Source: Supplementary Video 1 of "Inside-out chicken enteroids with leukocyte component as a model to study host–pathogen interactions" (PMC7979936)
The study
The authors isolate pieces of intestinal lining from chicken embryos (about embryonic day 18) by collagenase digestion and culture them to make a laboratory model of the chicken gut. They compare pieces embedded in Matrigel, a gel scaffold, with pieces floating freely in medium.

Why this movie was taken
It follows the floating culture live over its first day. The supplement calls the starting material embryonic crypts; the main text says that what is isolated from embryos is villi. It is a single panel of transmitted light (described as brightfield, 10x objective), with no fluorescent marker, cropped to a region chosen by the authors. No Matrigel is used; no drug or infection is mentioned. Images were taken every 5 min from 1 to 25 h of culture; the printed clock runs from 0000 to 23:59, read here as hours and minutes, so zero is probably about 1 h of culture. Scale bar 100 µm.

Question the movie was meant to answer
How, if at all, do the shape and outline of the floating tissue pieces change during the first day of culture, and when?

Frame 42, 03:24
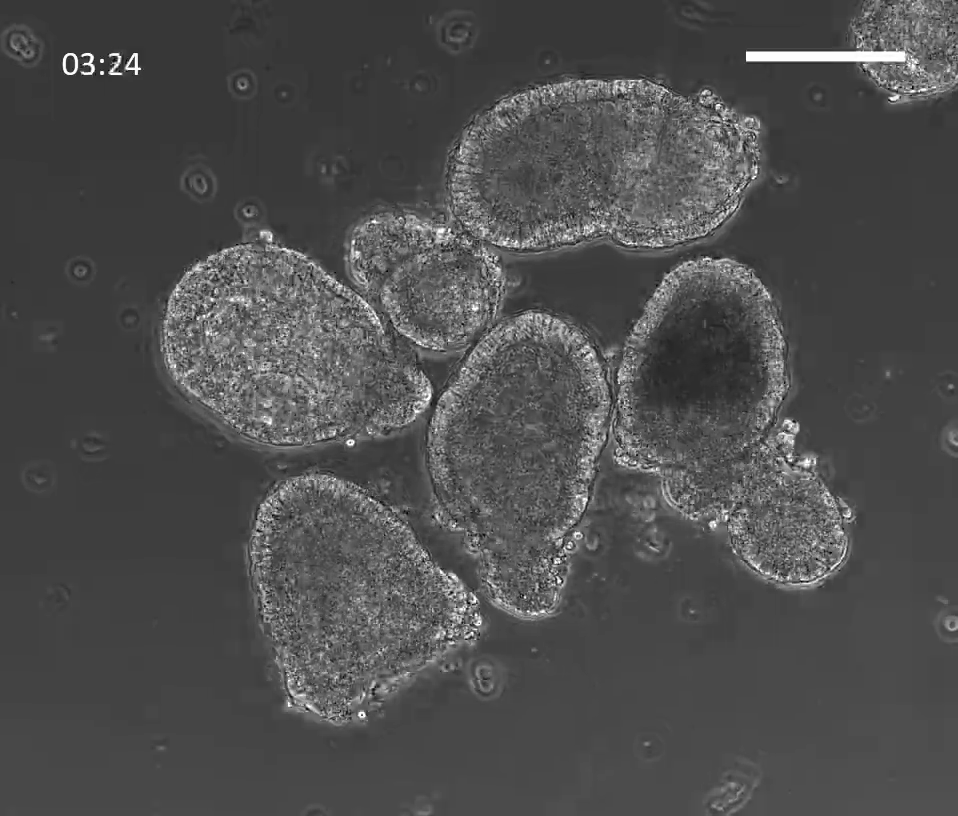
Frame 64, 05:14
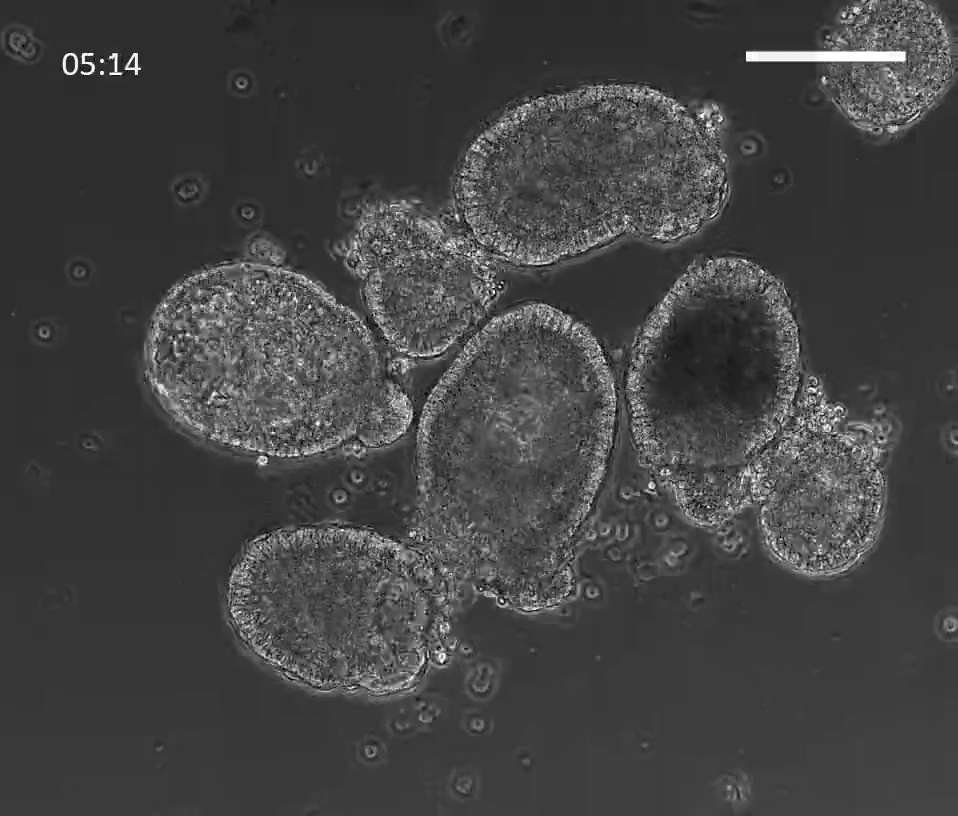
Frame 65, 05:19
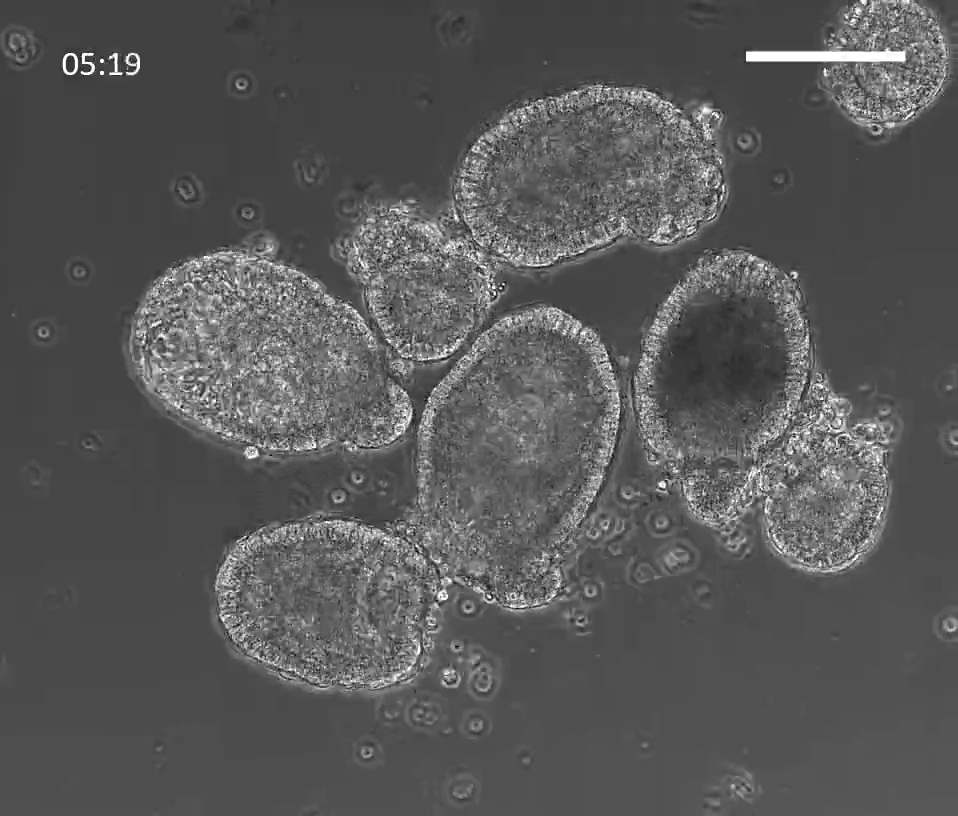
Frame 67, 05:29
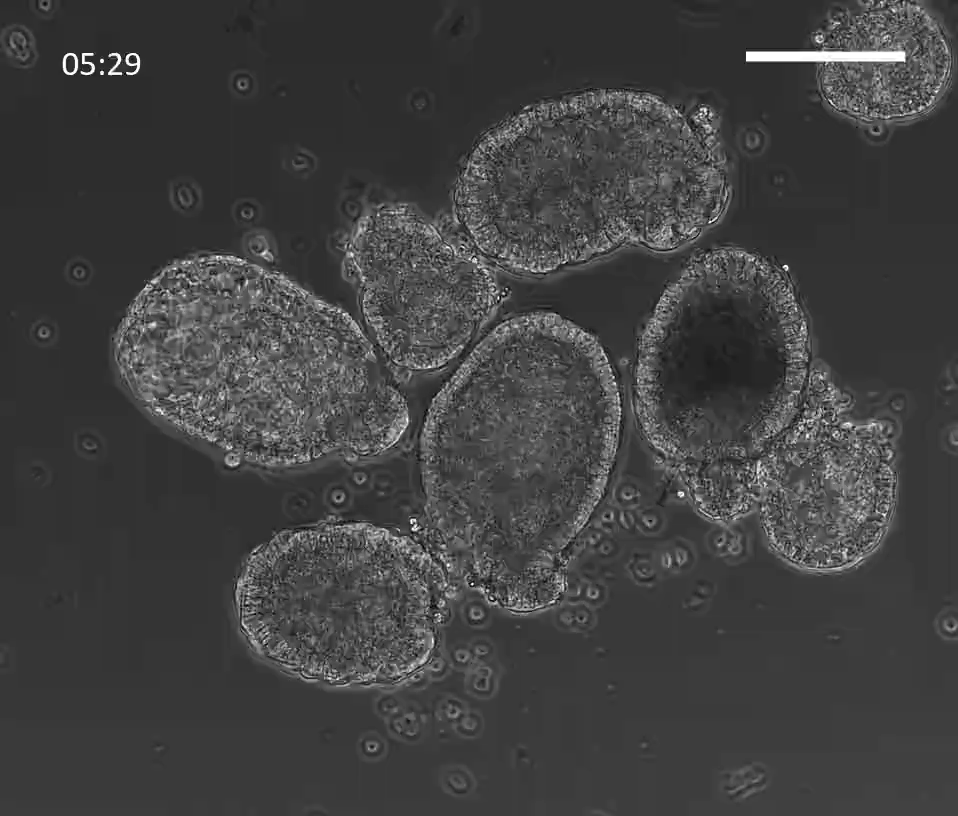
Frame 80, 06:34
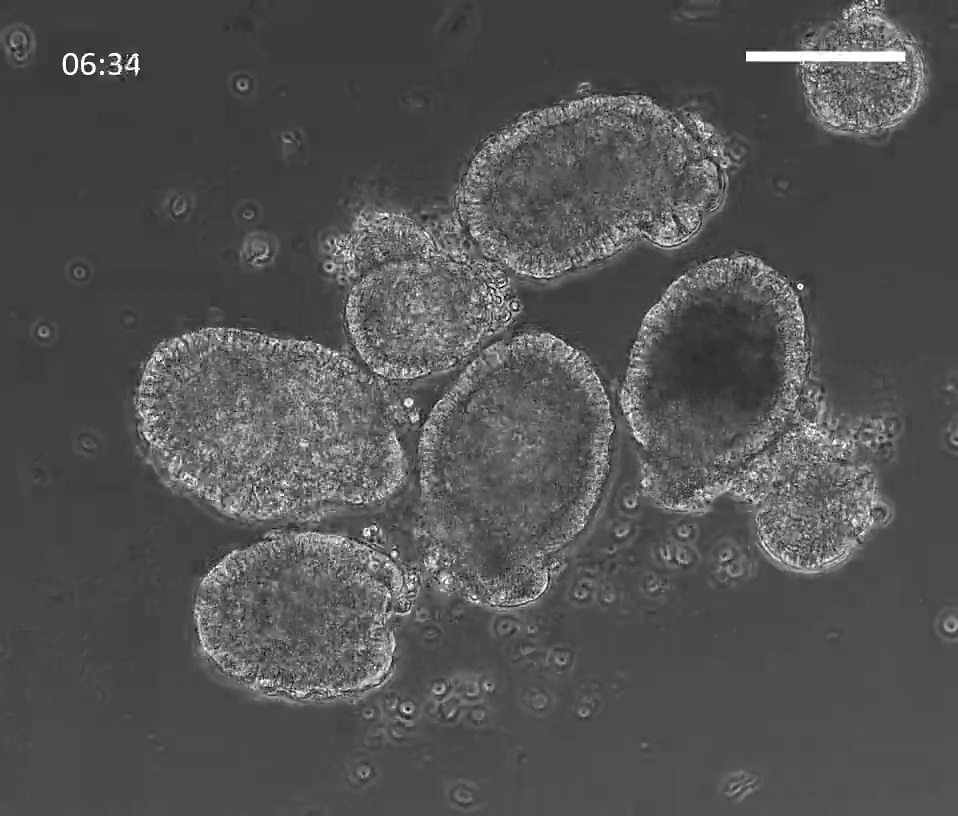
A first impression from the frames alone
Sawtooth volume cycles in a torn villus fragment, ending in a stable compact body. Frames: the fragment swells over tens of minutes to hours, then shrinks in both dimensions within 5-10 min around 04:19-04:24, 05:39-05:49 and 06:54-06:59. It stops large cycling once its palisade becomes nearly continuous after about 07:24. Established: hollow epithelial cysts can inflate by ion-driven water transport and deflate by rupture. Inference: an epithelium with its absorptive face outward pumps fluid into the core, and the incompletely closed torn edge acts as a pressure-relief valve. The unexplained part is why cycling stops when closure seems better: pumping may fall, back-pressure may rise, or a slow permanent leak may remain. The decay suggests the cycle reports barrier maturation.

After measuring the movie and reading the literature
One floating gut piece inflates and collapses repeatedly
One of five tracked pieces of embryonic chicken gut lining, floating in medium, swelled for about one to two hours and then shrank within 5-15 minutes, three times over, as if filling with fluid and leaking, although fluid flow itself was not measured.

What is missing comes first: no 3D stack, dye or inhibitor exists here, so fluid flow, rupture and barrier state are untested.

What is seen is firm in one piece out of five tracked. The left fragment's projected area climbs from 23.6k to 43.7k px2 in 115 min, then falls 30% in one 5-min frame (04:19-04:24). It rises again and falls 41% in 15 min (05:34-05:49), then rises again and falls 29% in one frame (06:54-06:59). Typical frame noise is 2.7%. Both axes shrink all three times. Neighbours change by at most 12% and do not match. Debris beads stay on the same sides in the two collapses where they can be followed, which argues against rolling.

The wall thins as the piece swells: rim texture falls with area over frames 20-110 (rho -0.77), though not over the whole movie (rho 0.01). The tall palisade is back after the second and third collapse but not the first. Fluid entering an apical-out sac and leaking out at intervals fits best, about 65%. Contraction of muscle or stroma in the core is a serious rival for the sudden drops, about 25%, because villus cores contain muscle and the outline later looks crenated. Both may act together.

The first reader's two mechanism details are not established. The torn edge was not seen to act as a valve: in two collapses the free end retracts while the neck stays, in the third several sides retract, and none of this locates a leak. Cycling becomes smaller but does not cleanly stop: one-frame drops of 12-17% follow at frames 89, 140 and 210, some possibly focus or contour error. The central piece, already rounded, pulses four times later, but only one pulse ends abruptly (-15%, frames 240-241); the other three fall over 20-45 min. So it does not confirm the sawtooth, and it does not support closure as the switch.

The source paper uses the movie for compaction and budding. Fig 1e shows only 1, 9, 17 and 25 h, and the passages found do not mention volume cycles. Barrier was shown at day 2 only. The nearest opened paper reports inflation and sudden collapse in pancreas and cholangiocarcinoma organoids; Hydra spheroids also show large cycles giving way to small ones. What remains new is one apical-out chicken villus piece doing this in its first hours: a new case of a known behaviour, with cause untested.

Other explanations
1) Contraction of muscle or stroma in the villus core driving the sudden drops, with or without fluid release: about 25%. For: chicken enteroids express smooth-muscle genes and villus cores contain fibres; outline looks crenated at frames 141-150; palisade is not restored after collapse 1 as simple deflation would predict; fast shrinkage of both axes. Against: does not by itself explain a near two-fold area gain with wall thinning (+86%, +40%, +62% area in the three rises). 2) Passive or osmotic swelling of collagenase-treated core: about 5%. Against: three cycles. 3) Rolling or tilt of a flattened piece: about 3%. Against: both axes fall together; beads stay in place in 2 collapses. 4) Focus or imaging artefact: about 2% for the three large events; more plausible for the small drops after frame 138. Reasons for smaller late changes (persistent leak, weaker transport, stiffer core, true sealing) cannot be separated.

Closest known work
Nearest: PMC7903752 (opened passages): pancreas and cholangiocarcinoma organoids inflate, suddenly collapse to about initial size and expand again, with a model of osmotic influx and rupture. Same: slow rise, sudden collapse, repeat. Differs: hollow organoids secreting into a lumen; here a primary, apical-out villus piece with a tissue core. What is left as new is only the tissue and polarity, in one piece. PMC8664257 (opened passages): Hydra tissue spheroids inflate, rupture and deflate, with large slow cycles changing to small fast ones when the mouth forms. Same: cut tissue, large then smaller changes. Differs: animal, osmotic source, mouth. PMC9933378 (opened passages): chicken villus tips seal over around lamina propria; smooth-muscle genes; no cycles in passages returned. PMC7275437 (opened passages): sheared villi self-repair to spheroids; no cycles in passages returned. PMC9889654 and PMC11576162 (opened passages): apical-out barrier and nutrient uptake; no cycles in passages returned. PMC6391775 (abstract only). A mouse intestinal organoid inflation-collapse study is recalled from memory; the search did not return it, so it is an unchecked lead.

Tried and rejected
Threshold segmentation merged touching fragments. First tracker gave no output. Tracker with strong temporal prior lagged collapses; values come from the second pass. Centre area before about frame 50 and early top and lower-left outlines are unreliable and not used. Swings near 10% in the top, right-dark and lower-left traces were not checked by eye and are not counted for or against. Withdrawn from my first version: that the centre repeats slow-rise/fast-fall (only 1 of 4 pulses does), that the palisade recovers after every collapse (2 of 3), and that the free end is the main retracting side in all three (2 of 3). Debris moving near the centre piece's base at frames 102-105 could be outflow, but loose debris moves throughout.

